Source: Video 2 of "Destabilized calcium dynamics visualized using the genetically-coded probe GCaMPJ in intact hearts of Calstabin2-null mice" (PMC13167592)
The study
The authors use transgenic mice expressing the calcium sensor GCaMPJ only in heart muscle cells (αMHC promoter). They image isolated, perfused hearts and test how Calstabin, a protein that binds the ryanodine receptor (the calcium release channel), affects calcium handling under pacing or ischaemia-reperfusion.

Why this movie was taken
It has no caption; the text cites it with Video 1 for close-up imaging of the intact GCaMPJ heart. It appears to show a small area of the left ventricular surface of a Langendorff-perfused heart, probably without Calstabin2 deletion. Whether the heart was ischaemic at this moment is not clear. Green is GCaMPJ, brighter when calcium rises. Single panel, 512 by 512 pixels, 151 frames; no clock or scale bar is visible, and the frame interval and pixel size are not stated for this movie. Hearts were pressed gently against glass to limit movement, but some residual motion is possible.

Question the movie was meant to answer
What calcium activity, if any, can be seen at fine scale in the intact heart, and where and when does it occur?

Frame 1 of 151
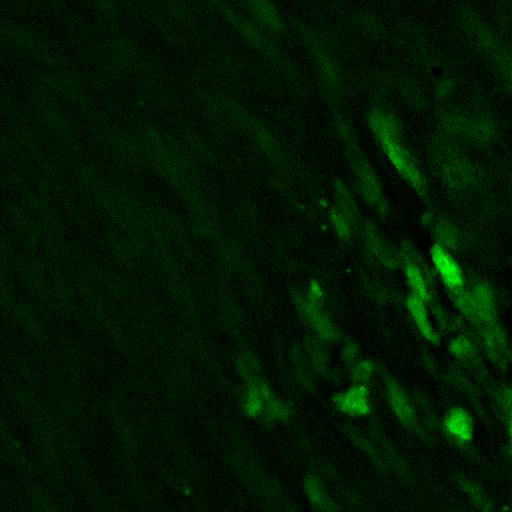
This is the wall of a beating-capable mouse ventricle, in which heart muscle cells lie end to end in parallel, joined by gap junctions, and carry the calcium sensor GCaMPJ. Normally each action potential lets a little calcium in through L-type channels. That opens ryanodine receptors on the sarcoplasmic reticulum, the released calcium drives contraction, and SERCA and sodium-calcium exchange then clear it. Because excitation spreads through gap junctions, neighbours should brighten almost together; a cell that leaks calcium through its ryanodine receptors, which Calstabin2 helps keep closed at rest, could instead fire waves of its own. The movie can test which pattern occurs here.

At this moment the tissue is not in a shared calcium transient: most myocytes are dim, faint streaks following the fibre direction, while a scattered minority are bright beside dark neighbours. Some bright cells are slender and aligned with the fibres. Others are short and blocky, which may mean hypercontracted, calcium-overloaded cells, or simply cells cut obliquely by the optical plane. Uneven sensor expression or focal depth could also produce this mosaic, so one frame cannot show whether the bright cells hold high calcium steadily or are caught mid-wave. Brightness changes within individual cells will decide.

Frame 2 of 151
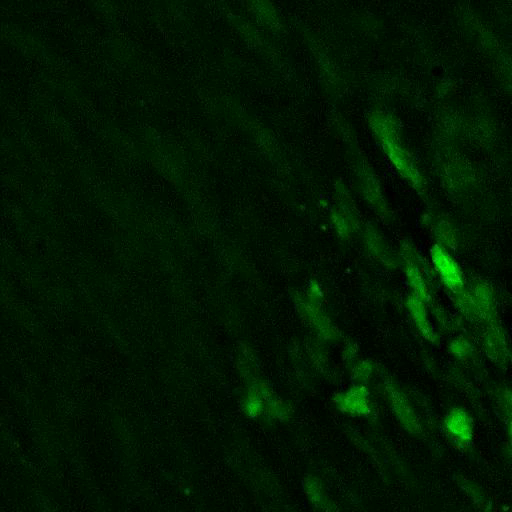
A few myocytes already change calcium over this single-frame step, each in its own way. In the long myocyte beyond the angular blocky cell, GCaMPJ signal moves along the fibre axis: the end nearer that cell dims by about a tenth while the other end brightens by about a fifth, as expected if a front of ryanodine receptor release is passing through. The two slender end-to-end cells beside the brightest myocyte dim together by 10-15%, as if SERCA and sodium-calcium exchange were clearing an earlier release. A compact patch brightens in the isolated cluster.

The brightest myocyte and the blocky cells hold their signal, so this is not a change in illumination or a field-wide loss of focus, and no rise is shared across neighbours. The steady cells may hold sustained high calcium, perhaps because release outpaces removal, or may simply carry more GCaMPJ. One step cannot exclude a small local tilt, and with the frame interval unknown, paced beats falling at the same phase remain possible.

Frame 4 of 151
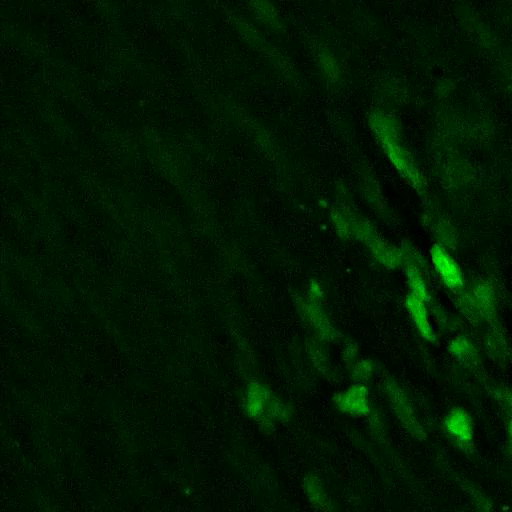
Individual myocytes are changing calcium out of step with one another, which points to local release within cells rather than a shared beat. The strongest change is in the slender end-to-end pair beside the brightest myocyte: the lower cell rises by over 40% in two frames, first near its junction with the upper cell and then along its length, while the upper cell is only starting to recover. Between this pair and the small cluster beside the specks, a dim myocyte brightens over two successive frames until GCaMPJ signal spans the gap, while a neighbouring fibre-aligned cell fades steadily. Farther along the fibres, a faint streak gives way to a compact bright patch, and in the isolated cluster the brightest region shifts along the cell.

Probably these are calcium waves: ryanodine receptors release calcium, which triggers the next release sites along the cell, and SERCA clears it behind. An action potential would have raised these coupled neighbours together. Small specks stay in place, which argues against sideways motion, though a tilt in focus could still contribute.

The brightest myocyte and the blocky cells barely change and may be calcium-overloaded.

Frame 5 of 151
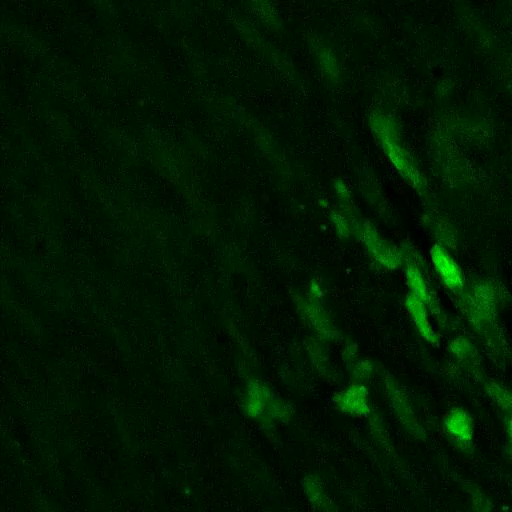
Calcium release is shifting between sites in the bridging myocyte, while other cells start or finish their own discharges. The bridging cell's upper part, beside the specks, fades and reopens a dark gap, but its middle and lower end, next to the slender pair, brighten to their strongest yet; the discharge is therefore now centred toward the pair. A compact bright patch also appears at the far end of the slender cell beside the specks. The signal leaves a dark stretch between this patch and the bridging cell, so it is more likely a separate initiation than the end of one wave. Adjacent small specks stay fixed, so sliding tissue is a poor explanation.

In the slender pair, the upper cell rises by nearly 30% just as the lower one passes its peak. That order would fit release being handed across their junction, although one such event could be coincidence. Another fibre-aligned myocyte, below the angular blocky cell, brightens over a longer stretch. These opposite changes again show no shared, action-potential-driven transient.

The brightest myocyte and the blocky cells hold their signal. Sustained calcium overload or simply high sensor expression would both fit.

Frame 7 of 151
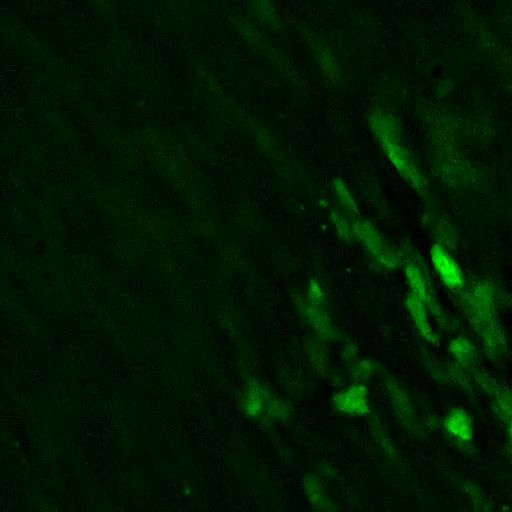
Calcium release is probably still spreading inside individual myocytes, each on its own schedule. Beside the fixed small specks, a slender cell that had been bright only at one end lengthens its GCaMPJ signal step by step along the fibre axis over two frames, as expected if released calcium recruits the next ryanodine receptor clusters. The original end stays bright, so clearance has not yet visibly caught up there.

In the curved bridging cell next to it, the strongest signal moves the opposite way, fading at the end by the slender pair and rising at the end by the specks. The broad, dim cell beyond the brightest myocyte also extends its signal along the fibres. These differing directions, with the specks in place, argue against a shared beat or simple sliding, though local tilt through the focal plane remains possible.

Both cells of the slender pair now fade after their flare, so they too release and clear calcium, from a high baseline. The angular blocky cell brightens by about an eighth, a modest rise that may mean it can still release calcium. The brightest myocyte and the larger rounded blocky cell hold nearly constant signal.

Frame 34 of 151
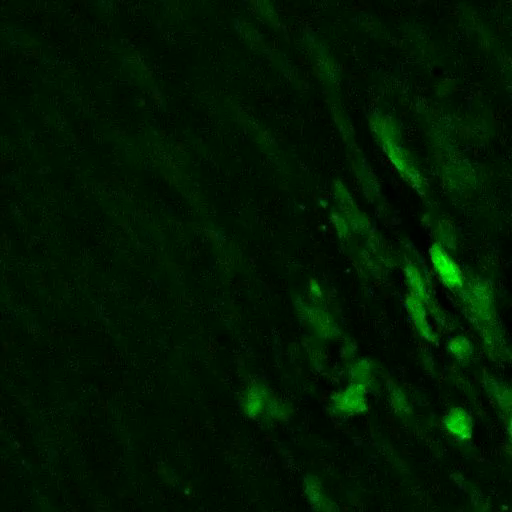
The dim myocytes keep firing local calcium waves, and several fire repeatedly. The slender cell beside the fixed specks discharges about every eight frames (peaks near 15, 23 and 31), each time from its far end along the fibre axis before fading. That is expected if SERCA refills the sarcoplasmic reticulum until ryanodine receptors discharge again.

The clearest front runs down a previously dark strip next to the bright upper myocyte, advancing from its far end over frames 30-33; the strip also fired around frame 14. The half nearer the clusters lights about a frame before the front arrives, and did so around frame 14 too, so the strip is probably two cells end to end, each with its own release site, rather than one long cell.

The slender pair cycles throughout, once every 5-6 frames, the lower cell leading the upper by about a frame. The angular blocky cell flares by about a fifth at frames 31-32, as the cell touching it also brightens, so it still cycles modestly. A small round bright cell just beyond the pair flickers every three or four frames, close to the sampling limit. The brightest myocyte and the larger rounded blocky cell hold steady; overload or high sensor expression fits. Still no synchronous transient crosses the tissue, although undersampled beats cannot be excluded.

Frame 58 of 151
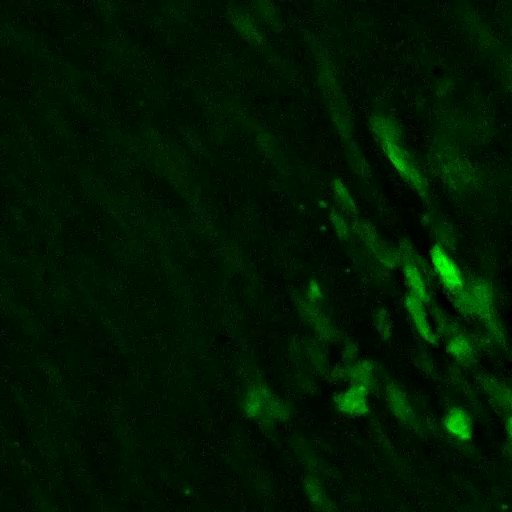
The myocytes remain in an asynchronous, wave-prone state, and the same cells discharge again. The myocyte bridging the gap between the slender clusters brightens first at its lower end, then along its length, and fades over about three frames. As it fades, the slender cell beside the specks relights from one end; it had also fired around frames 37 and 45, so this is one more cycle. Rise, spread and decay within each cell fit ryanodine receptor release followed by SERCA and exchanger clearance; their offset timing suggests each store refills on its own schedule, though one cell triggering the next cannot be excluded.

A short myocyte in the dark area between the clusters and the angular blocky cell lights over two frames. It also fired around frames 9 and 25, so it reaches its release threshold far less often than the slender pair, which completes a cycle every 5-6 frames. In the strip, a wave now runs from the far end again, whereas around frame 44 release began at the boundary between its two halves and spread both ways.

The brightest myocyte and the larger rounded blocky cell still hold steady, while the angular blocky cell rises modestly around frames 46 and 58. Most obvious events lie near the bright cells, but fainter ones also arise in the dim tissue farther out.

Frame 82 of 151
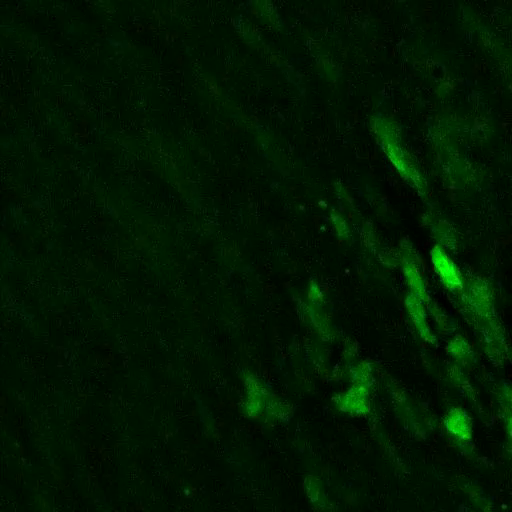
The patch is still discharging asynchronously with little change in overall state, so calcium release and clearance are probably still cycling rather than running down. The short myocyte that lit at frame 58 is dark again, so its rise was a transient release that SERCA and sodium-calcium exchange could clear, not the onset of lasting overload. The bridging myocyte fires again, igniting near its lower end around frame 69 and reaching its upper end by frame 73. As it fades, GCaMPJ signal passes into a fainter, broader cell alongside, swelling toward that cell's lower end by frame 78 before it too fades. The cell touching the angular blocky myocyte then brightens, and the broad cell beside the brightest myocyte extends its signal along the fibres.

The slender pair dims and recovers about four more times, the lower cell first, so it oscillates on a high baseline. The angular blocky cell rises once, around frames 72-73. The strip fires around frame 74, this time lighting along most of its length within two or three frames, so it probably has several release sites.

The brightest myocyte and the larger rounded blocky cell barely change, which argues against whole-field focus drift, though local cyclic tilt could shape some of these changes.

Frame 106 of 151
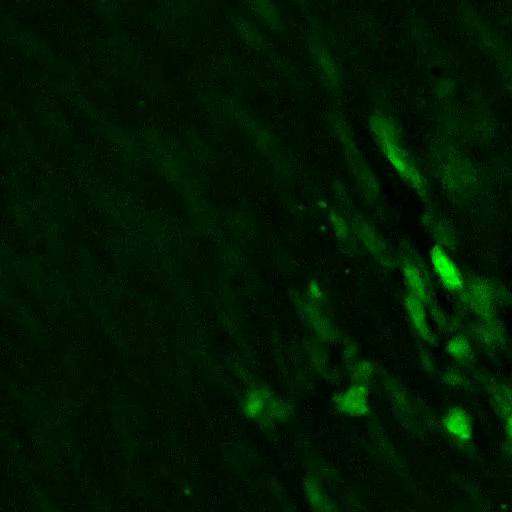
The patch has settled into no new overall state, and individual myocytes are still firing calcium waves. The strip beside the bright upper myocyte fires twice. Around frame 85 its near half lights first, and the far half follows about three frames later with a front running toward it, so the halves can discharge separately. From frame 101 GCaMPJ signal starts as a compact patch at the far end and lengthens over about four frames toward the boundary, the near half lighting about when the front arrives. The far half usually starts at its far end, perhaps because release units there are leaky or heavily loaded.

From frame 98 a wave runs from the far end of the slender cell beside the specks into the upper part of the bridging myocyte, toward the slender pair and so opposite to frame 58. Waves may therefore enter the bridging cell from either neighbour. In the pair, both members dim and relight, the lower one about a frame before the upper, as in their other cycles.

Fainter waves cross separate myocytes in the dim tissue far from the bright cells. Around frames 98-106 the whole field, including the steady cells and fixed specks, also brightens by a few per cent, most simply a change in illumination. I still see no synchronous transient.

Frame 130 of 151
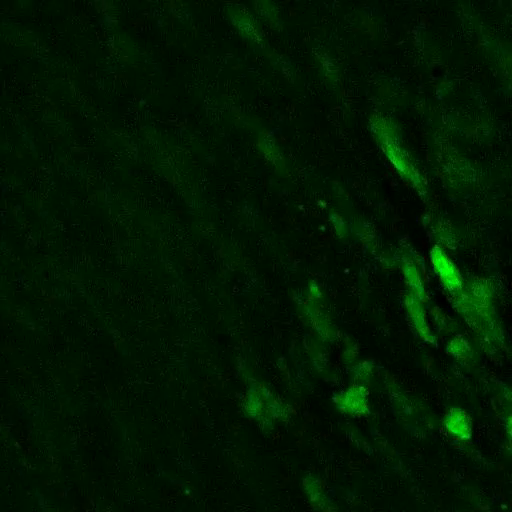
The myocytes are still discharging and recovering individually, so the patch keeps its wave-prone state. The broad cell beside the brightest myocyte shows it best: GCaMPJ signal is confined to its near end, strengthens there, then fills the cell along the fibre axis over about three frames, as expected if each ryanodine receptor cluster recruits the next. Meanwhile, the long myocyte beyond the angular blocky cell fades, probably as SERCA and sodium-calcium exchange clear its calcium. The slender pair dims and recovers, the lower cell slightly ahead of the upper, as in nearly every cycle so far; this favours the lower triggering its partner across their junction, although two rhythms of similar period could also fit.

The strip has cleared its frame 106 wave and another at frames 114-120, and the short myocyte has fired once more, around frame 123. Two fibre-aligned myocytes farther out in the dim tissue are now brighter, one strongly, and fainter fronts cross other cells there, so release is not confined to the bright patch.

The brightest myocyte and the larger rounded blocky cell hold steady, so sustained overload and high sensor expression remain unresolved. The angular blocky cell still shows small rises, so it can still release and clear calcium.

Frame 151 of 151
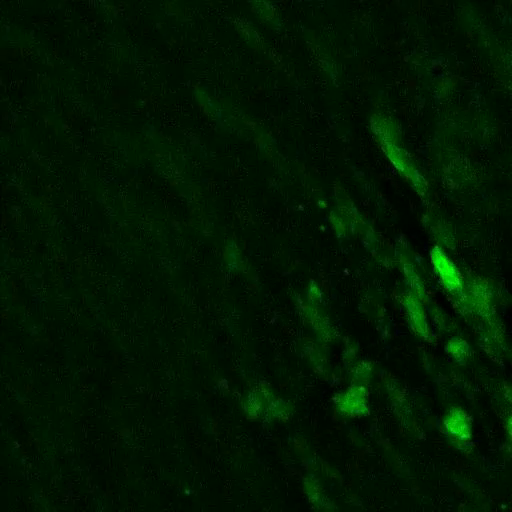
The patch ends as it began, with myocytes discharging and recovering separately, so their calcium cycling has not run down. In the long myocyte beyond the angular blocky cell, which faded at frame 130, GCaMPJ signal returns around frame 138 and again around frame 147, each time as a compact patch that spreads along the cell and fades, full cycles of probable ryanodine receptor release and clearance.

The slender pair keeps flaring and dimming, the lower cell usually a frame or two ahead, which strengthens the case for coupling. The short myocyte of frame 58 fires again as they decline. In the strip, one wave runs its whole length over frames 131-138, but the next, from frame 142, stops at the boundary between the halves. Passage from cell to cell is therefore possible but not reliable.

In the dim tissue, the two myocytes bright at frame 130 have faded. One new signal moves along the fibre axis away from the bright cells, and a separate patch lights, so release is scattered, not confined.

The angular blocky cell flares by about a fifth at frames 147-148, so it is not simply locked at high calcium. The brightest myocyte and larger rounded blocky cell never visibly cycle, leaving overload versus high sensor expression unresolved. No synchronous transient appeared, and nothing here shows whether ischaemia or Calstabin2 caused the waves.

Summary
Ventricular myocytes in this patch released calcium individually instead of in a shared beat. Probably, ryanodine receptors in a loaded or leaky store discharge, released calcium recruits the next clusters along the cell, and SERCA and sodium-calcium exchange clear it so that the store can refill. GCaMPJ signal moved along single cells from the first frames and was still doing so at frame 151. A long strip fired about every 14 frames, usually from its far end, though around frame 44 release spread outward from its middle. It behaves as two cells end to end: the near half often lit before the front arrived, one wave ran through (frames 131-138), and the next stopped at the boundary.

The slender end-to-end pair oscillated throughout on a high baseline, for about 26 cycles. Its mean interval lengthened from about 5.3 to 6.0 frames, but cycling did not run down. The angular blocky cell also rose repeatedly, by about 5-25%, roughly every 14 frames. Only the brightest myocyte, the bright upper myocyte and the larger rounded blocky cell held steady, varying by about 2%. The frame interval is unstated, so rates and wave speeds in seconds are unknown.

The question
The movie answers this well for where and in what order. Single myocytes brighten and fade out of step, many by a front moving along the fibre axis, and many fire repeatedly. The largest signals lie among the brighter cells, but fainter waves cross scattered cells in the dim tissue, for example at frames 97-105, 122-131 and 146-151.

I saw no synchronous transient. In the study's Video 1, shared transients raise the whole field more than threefold within a frame or two; here field brightness varies by only a few per cent. A small field-wide rise at frames 98-106 also affects the steady cells and fixed specks, so it is probably illumination. Beats lost between exposures cannot be fully excluded, though in paced mouse hearts evoked transients abolished the waves they met (PMC4251286). Fixed specks and opposite changes in neighbours make motion a poor sole explanation; local focus tilt remains possible. The movie cannot show what causes the waves: pacing, ischaemia and Calstabin2 status are not established.

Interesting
1. The slender pair fires one-to-one. The lower cell peaks first in 25 of 26 cycles, usually by one frame and at most three, and the upper cell's far end rises later than its end at the junction. Calcium or voltage probably passes from lower to upper cell. One-to-one timing: confident; gap-junction coupling: fairly likely. Test with faster imaging and a gap-junction blocker such as carbenoxolone.

2. Neighbours run at very different rates: a small round cell beside the pair flickers about every 3.4 frames, near the sampling limit, so its true rate may be faster; the slender cell by the specks fires about every 10 frames; the short myocyte only at frames 9, 25, 58, 85, 123 and 149. A dim signal just beyond the pair recurs near frames 30, 58, 88 and 113. Store load, receptor leak or damage may differ from cell to cell. Rates: confident; cause: unknown. Test store load with caffeine.

3. The steadily bright cells may be overloaded and injured, or simply express more sensor; few pixels are saturated in the recorded movie. In rat hearts permeabilised with saponin, irreversibly injured myocytes showed rapid asynchronous waves that slowed and then gave way to high, static fluorescence (PMC9842683), so cycling and static cells could be stages of one process. Steadiness: fairly sure; cause: a guess. Test with a calcium-insensitive reference fluorophore and a membrane-integrity dye.

